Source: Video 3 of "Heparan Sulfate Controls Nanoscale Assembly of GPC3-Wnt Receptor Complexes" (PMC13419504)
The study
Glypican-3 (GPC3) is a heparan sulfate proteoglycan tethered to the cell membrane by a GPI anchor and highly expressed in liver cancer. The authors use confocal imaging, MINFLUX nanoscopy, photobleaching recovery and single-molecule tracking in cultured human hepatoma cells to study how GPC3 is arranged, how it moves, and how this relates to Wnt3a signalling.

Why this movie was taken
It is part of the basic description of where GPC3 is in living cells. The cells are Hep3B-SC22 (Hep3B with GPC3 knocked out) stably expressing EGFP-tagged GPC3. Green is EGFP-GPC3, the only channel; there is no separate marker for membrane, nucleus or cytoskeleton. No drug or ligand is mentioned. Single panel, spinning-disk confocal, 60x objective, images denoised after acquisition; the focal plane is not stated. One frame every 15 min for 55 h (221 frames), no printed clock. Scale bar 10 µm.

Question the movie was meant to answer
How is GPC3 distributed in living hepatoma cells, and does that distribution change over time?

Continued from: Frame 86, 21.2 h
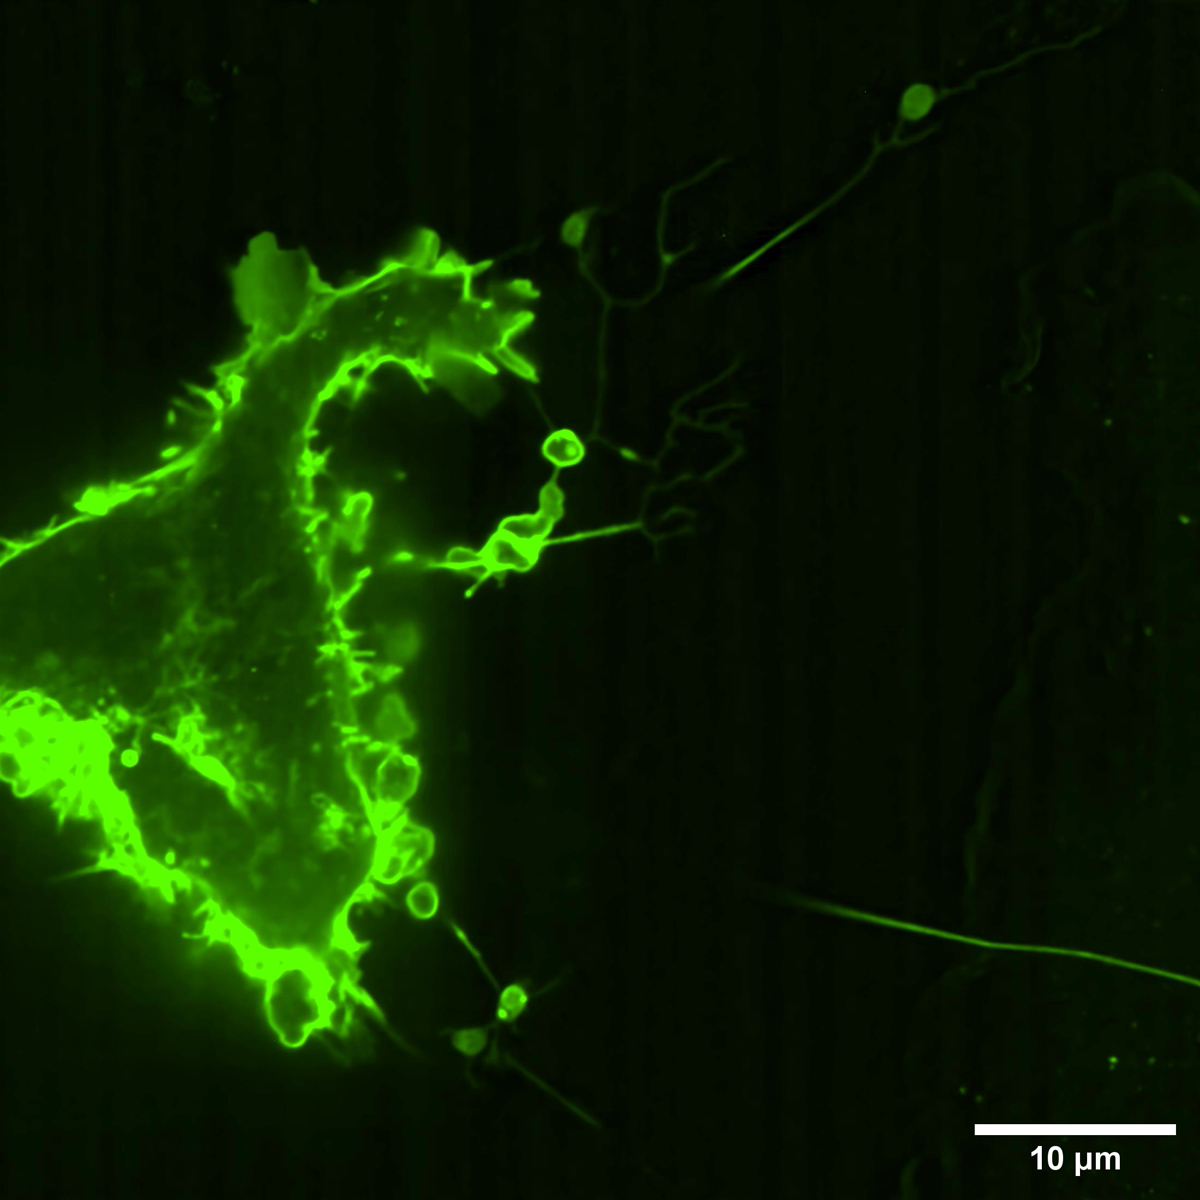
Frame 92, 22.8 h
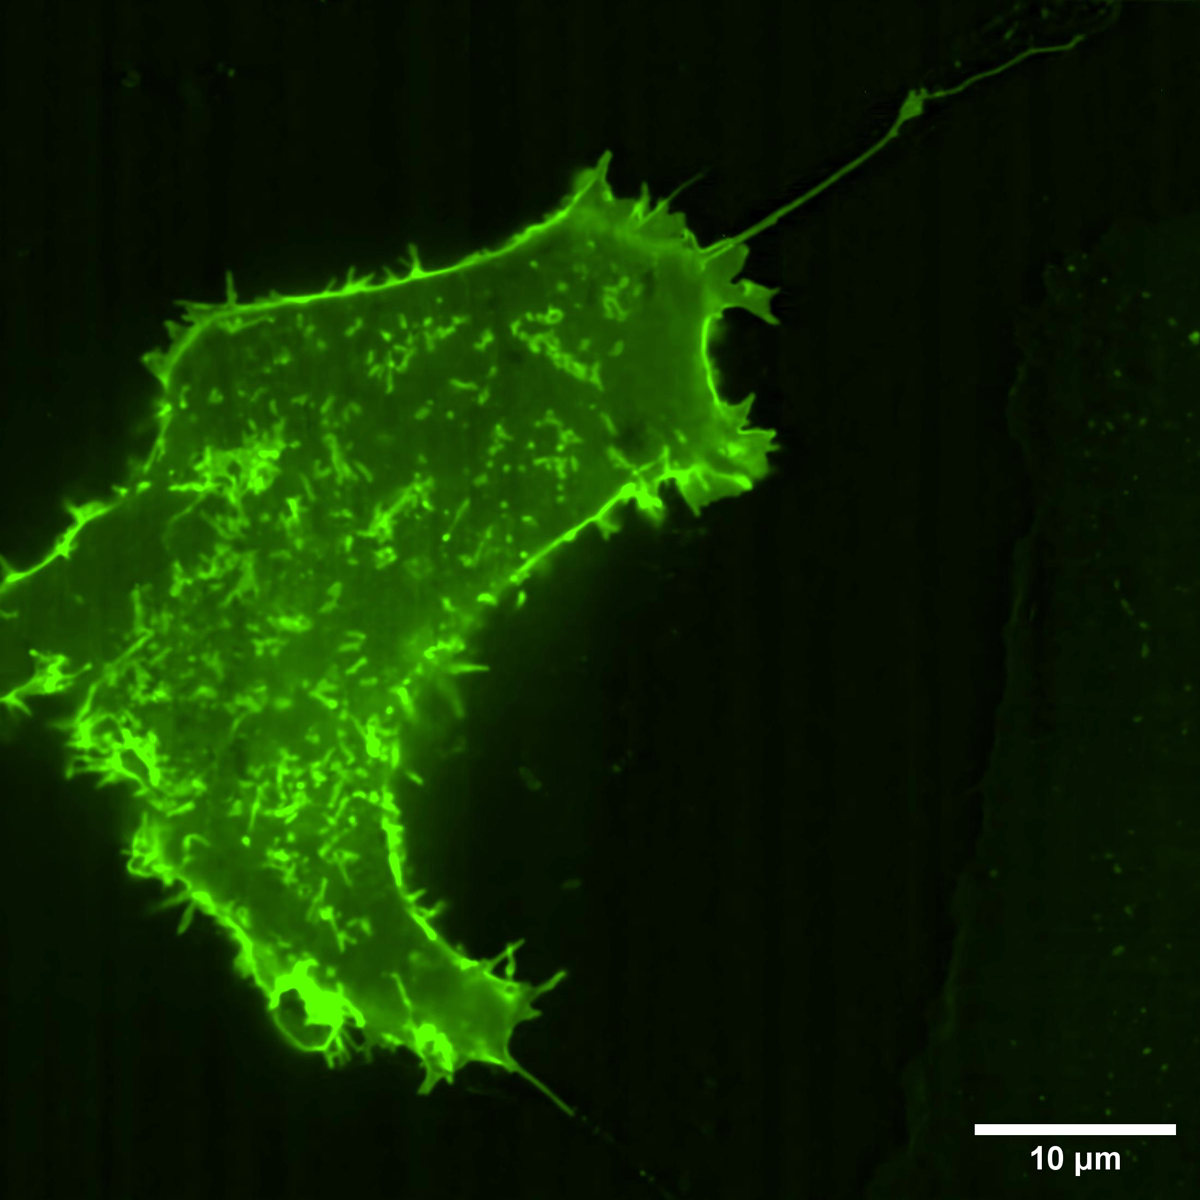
The cell finishes respreading, then rebuilds its GPC3-coated surface folds. The hooked arm and the folds around the old fibres join into one smooth sheet by 21.8 h. A ruffled lobe extends the lower end roughly 10 µm around 22.0 h, restoring a concave margin between two arms. Rods stay sparse during the fastest spreading, brighten by 22.2 h and are dense by 22.8 h, as expected if microvilli reassemble once spreading stops consuming membrane; newly delivered membrane could contribute. The front fans out at 22.2 h, recoils to an arc between two corners, then partly refills.

Most hollow bodies vanish as the cell overruns their fibres. A swelling on the upper fibre shrinks by 22.8 h, after that fibre joins the cell. Tension beads that drain back fit this better than the migrasomes I favoured. The long process I assigned to another cell meets this cell's lower end at 21.8 h, then disappears, so its origin is uncertain. No second daughter is visible, leaving division unproven.

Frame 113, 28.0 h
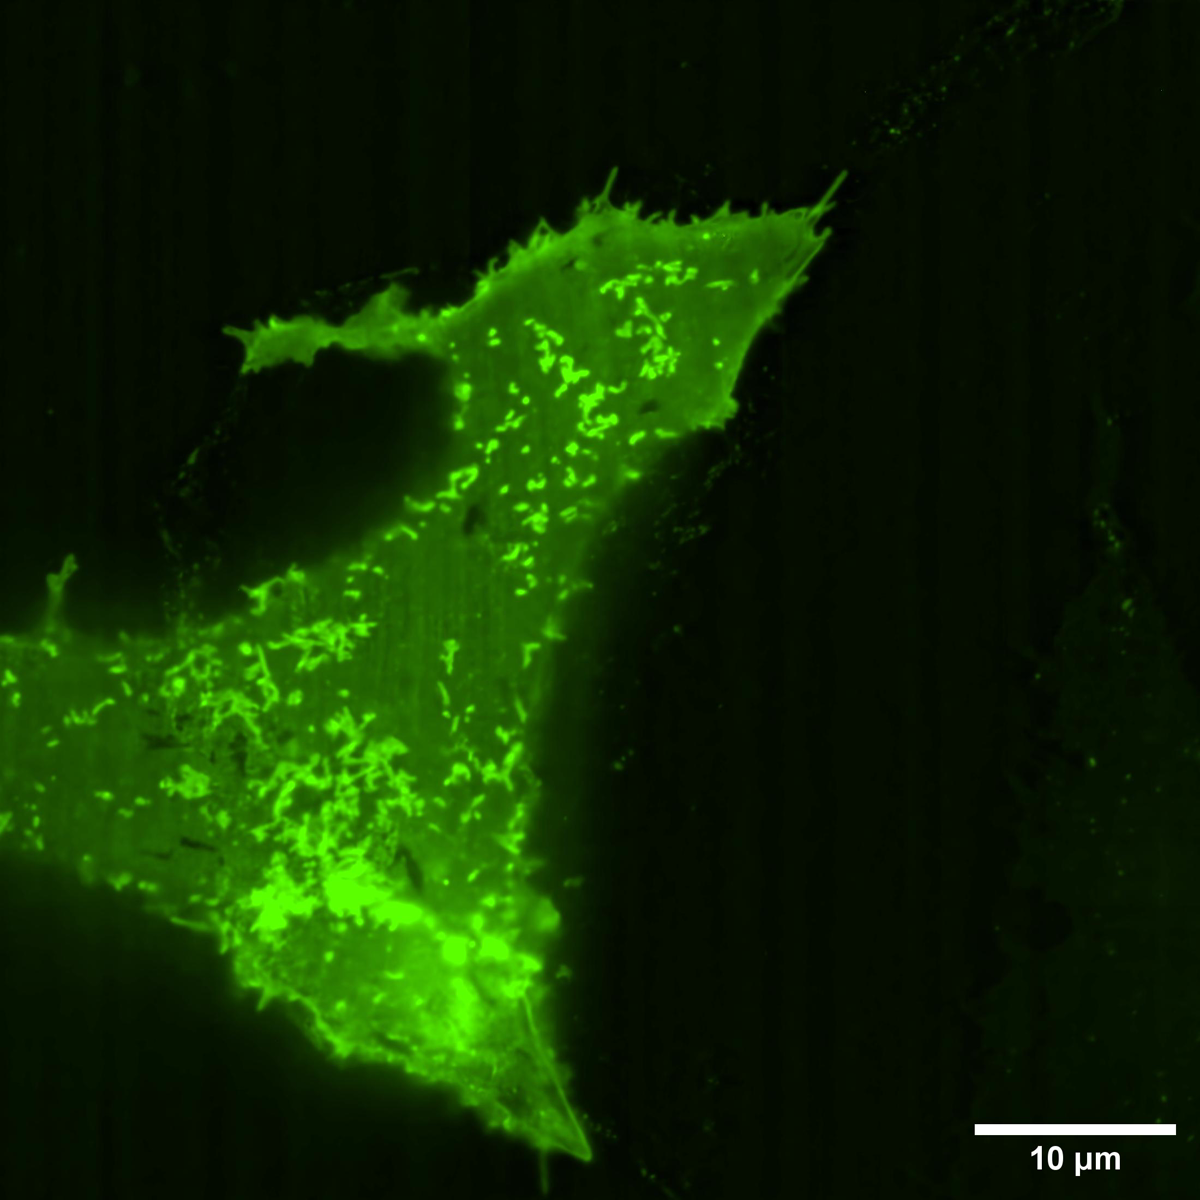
The cell is exchanging its smooth post-spreading form for a folded, three-armed one, and retracting edges leave GPC3 behind. By 23.5 h rods cover the body almost evenly and mostly stay so until 26.2 h, consistent with microvilli rebuilt once fast spreading ended. By 27.0 h they crowd the lower body. At 28.0 h saturated folds cross it beside a hazy lower end while the neck thins out, perhaps a new bulge like the 13.2 h one.

The upper fibre shortens from 23.5 h and is gone by 26.2 h. The margin between the upper-left corner and left arm then caves in: a ruffle about 5 µm wide sits there at 27.0 h while the corner looks cut off, but by 28.0 h a roughly 10 µm arm joins it, so a tether probably survived. GPC3-positive dots mark the former margin, probably membrane torn off at adhesions. Meanwhile the lower notch fills and that end sharpens.

GPC3-poor streaks, clearer from 27.0 h, suggest adhesions have matured again.

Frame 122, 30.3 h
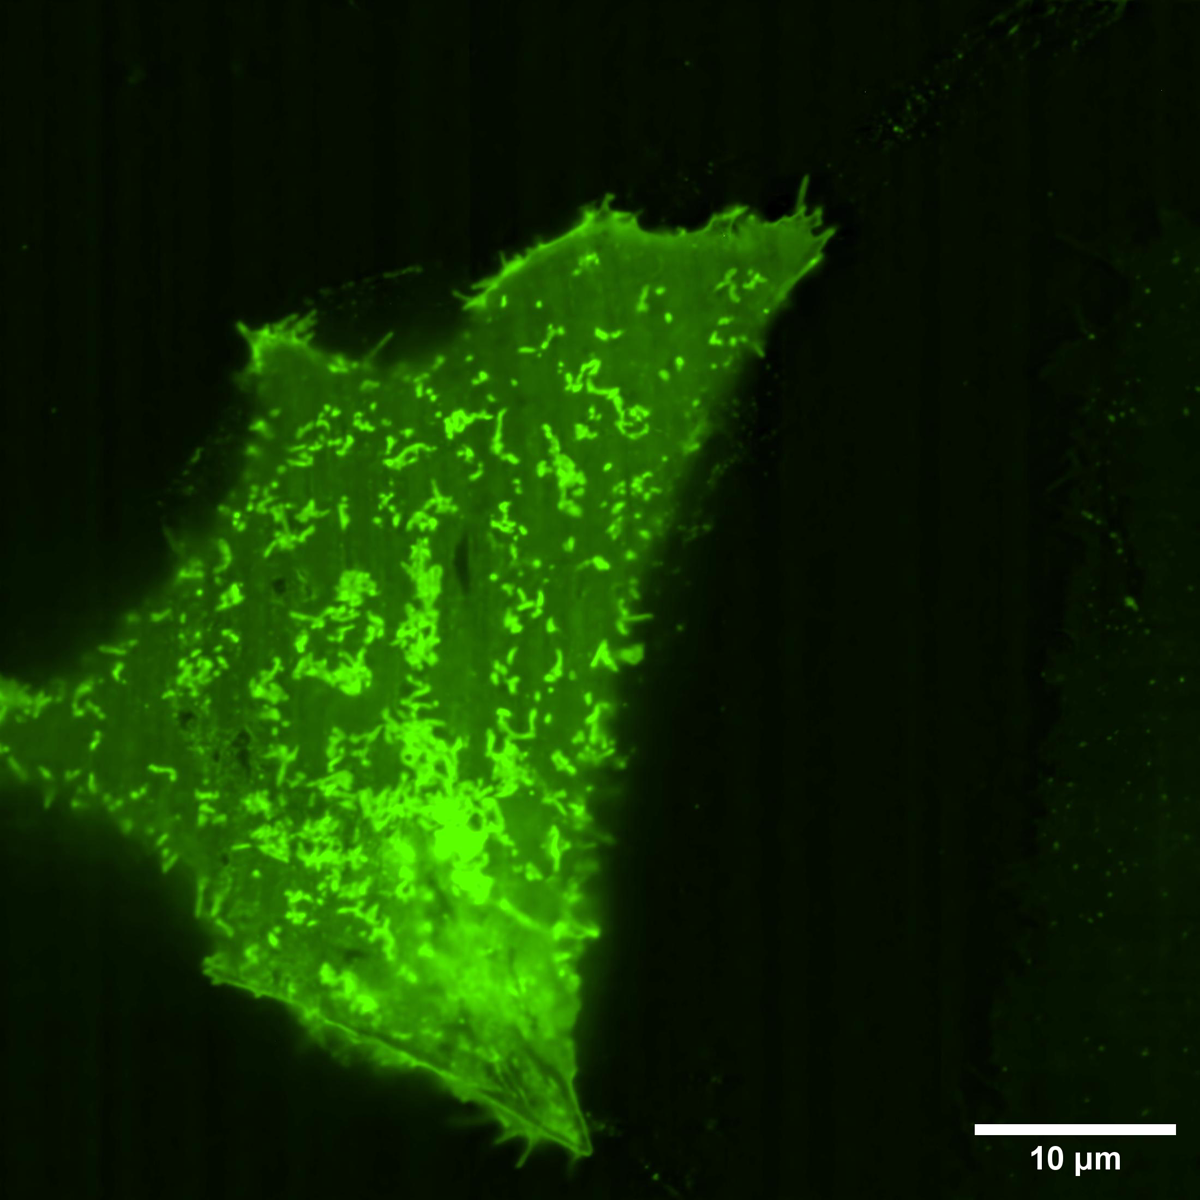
The cell closes the notch beside its thin arm and widens its neck, using the arm's tip as a fixed corner. The arm thins until 29.0 h while the neighbouring margin creeps outward. Between 29.5 and 30.0 h the sheet reaches the tip, having advanced roughly 10 µm in all, probably by actin-driven protrusion between firm adhesions. This supports a surviving tether. The opposite flank also moves out about 2–3 µm, mostly by 29.0 h, while the left arm narrows by about half and loses its GPC3-poor streaks, as expected if adhesions there disassemble.

GPC3-coated rods populate the widened neck and new sheet at about the same density as before, roughly a quarter of the area, and the saturated folds regroup repeatedly above a persistently hazy lower end. Spreading therefore need not deplete surface folds, unlike the rapid post-rounding spread; membrane from the left arm or newly delivered membrane may have kept pace.

The neck streak lengthens and shifts about 2 µm bodyward. Adhesion growth under tension could explain this, so not every streak is as fixed as those that stayed on the old flank for hours.

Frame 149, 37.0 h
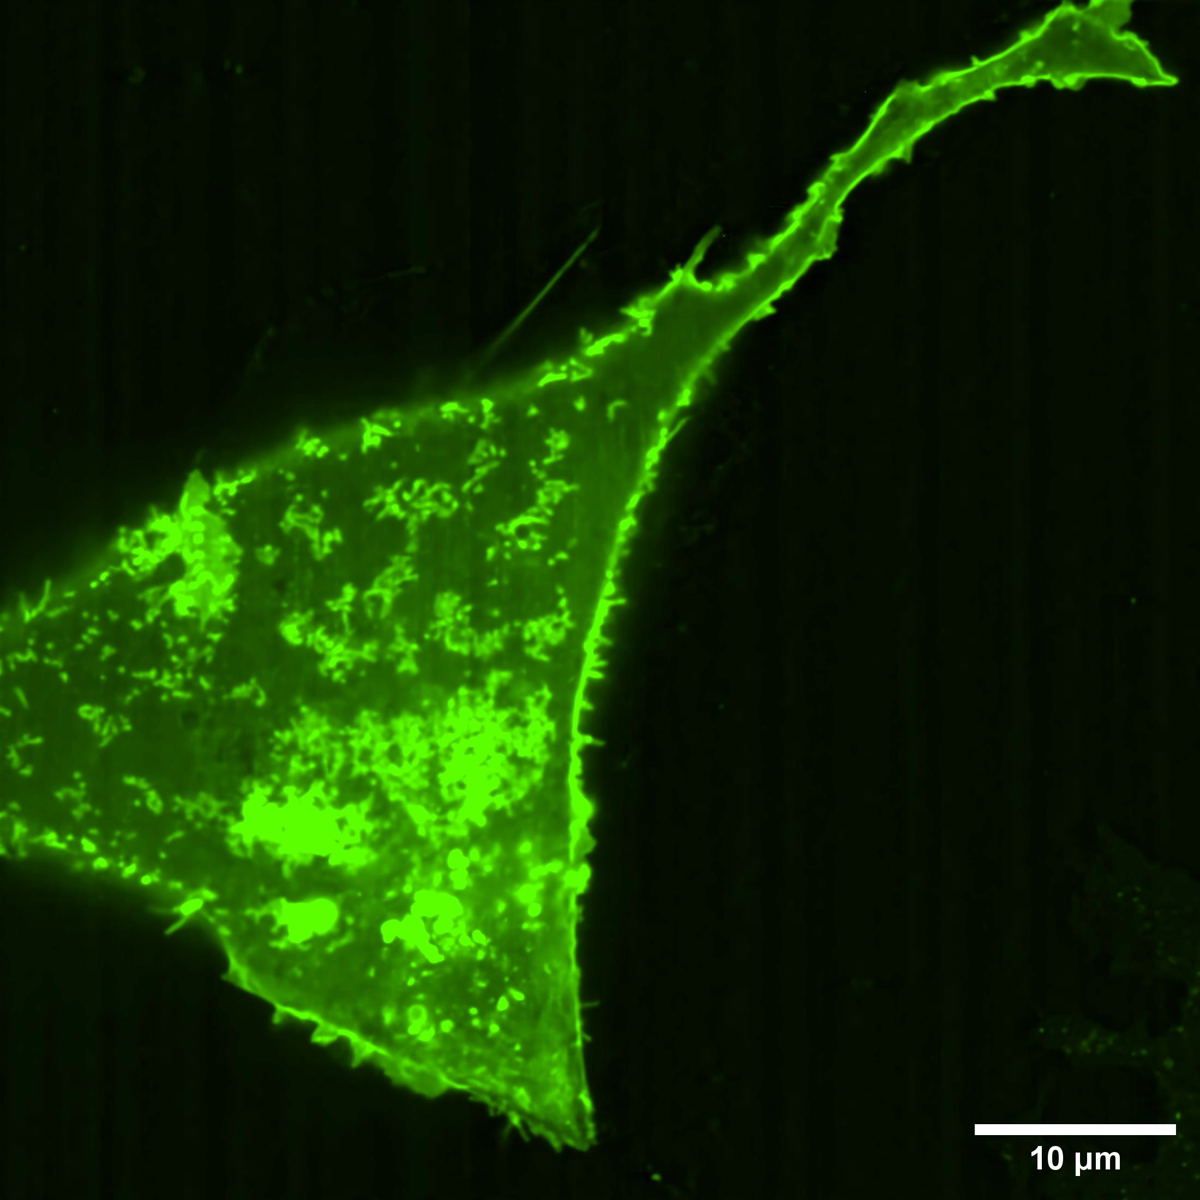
The cell is polarising along a new axis, sending a long arm from its upper-right corner while giving up two neighbouring corners. The left arm re-expanded first, to about 13 µm wide by 31.5 h, so the narrowing I noted at 30.3 h was temporary. From 33.5 h the upper-right corner thinned to a spiky point. Then, between 34.2 and 34.8 h, it shot out an arm about 15 µm long, roughly 0.5 µm per minute, which afterwards mostly held its course and fanned out at its tip by 37.0 h. It runs along a pre-existing trail of GPC3-positive dots, so leftover membrane or matrix may guide it.

After 36.0 h the upper margin snapped inward, leaving a straight GPC3-coated retraction fibre pinned at the old corner. Tension between the arm and left side probably pulled this edge smooth.

GPC3-coated rods are nearly absent from the arm. They crowded beside the opposite flank into a saturated patch at 34.8–36.0 h, then regrouped into several, with a probable ruffle on the upper-left margin. Rounder lower-end bodies could be blebs or vesicles. A long GPC3-poor streak along that flank disappeared by 37.0 h, perhaps an adhesion or membrane fold remodelling.

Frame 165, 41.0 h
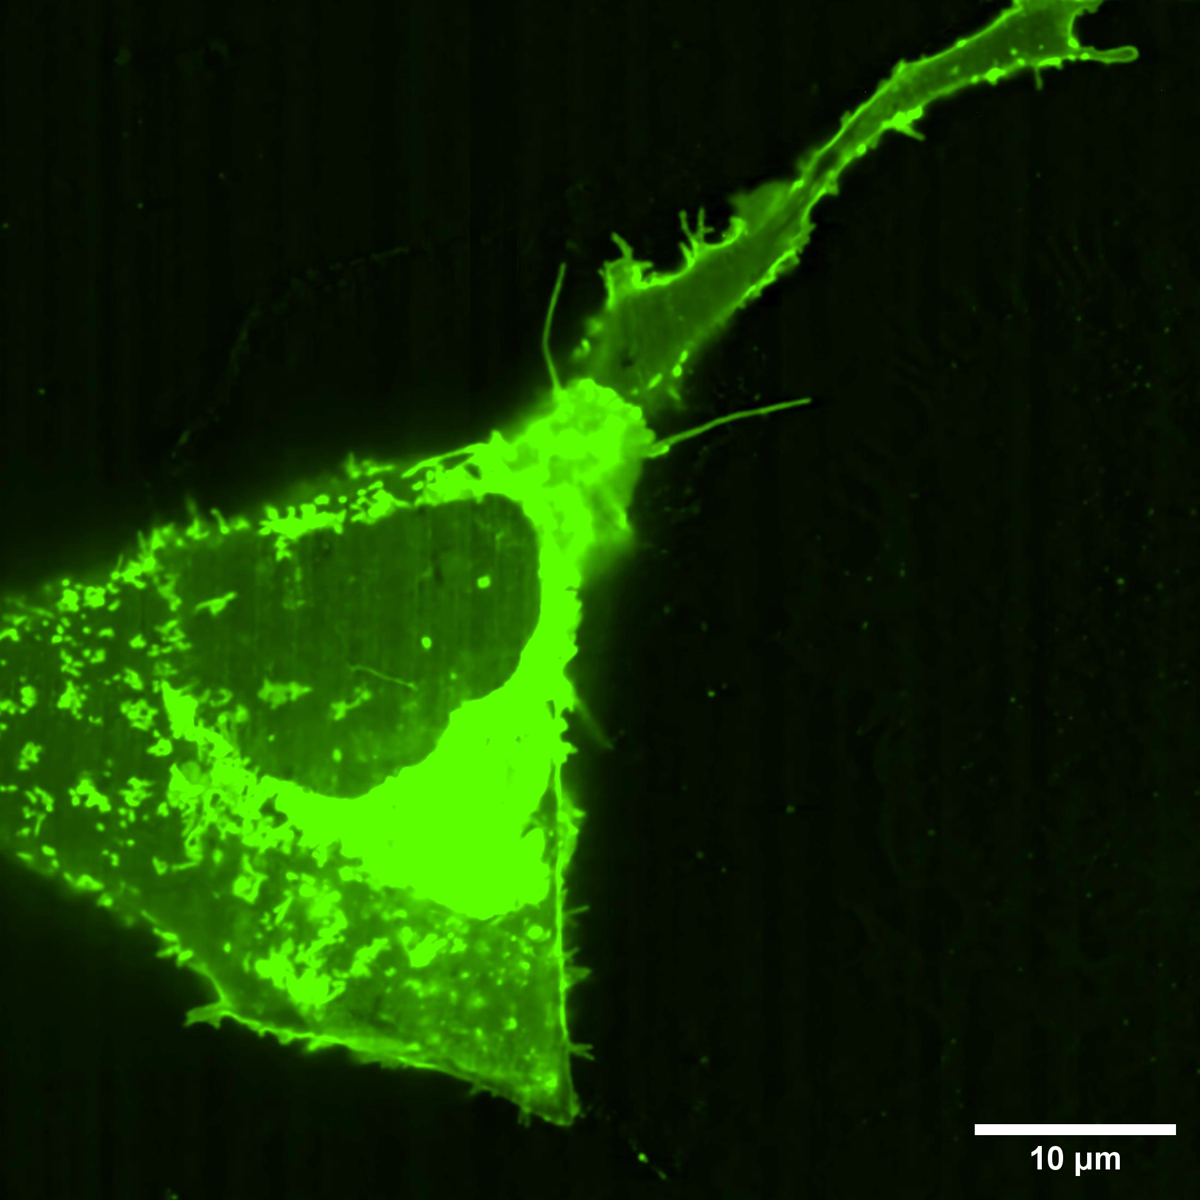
The cell has thrown up one large membrane sheet after another, ending in a massive crescent that sweeps up its GPC3-coated folds. At 37.2 h a scalloped, bright mass over 10 µm across filled the base of the neck. Further patches followed: about 8 µm wide near the upper margin at 38.2 h, 13 by 8 µm at the lower-left margin at 39.5 h, and a sheet at the upper left at 40.8 h. Most changed or dispersed within 15–30 min, and rods spread through the upper body between them. By 41.0 h a saturated band curved around a nearly rod-free area about 18 by 14 µm, which kept an even, dim GPC3 signal, as expected of flat membrane.

A giant dorsal ruffle fits best. Hep3B cells make circular dorsal ruffles [PMC9264614], and in other cells the interior of such a ring is depleted of cortical actin [PMC5481797], which could dismantle microvilli there. That would place the rods on the upper surface. The area is also nucleus-sized, so folds crowded beside a nucleus remain possible.

Contraction probably narrowed the neck too: a hazy, folded mass fills it, with GPC3-coated fibres stretched on both sides, while the anchored arm persists. This may precede another rounding, but the body is still spread.

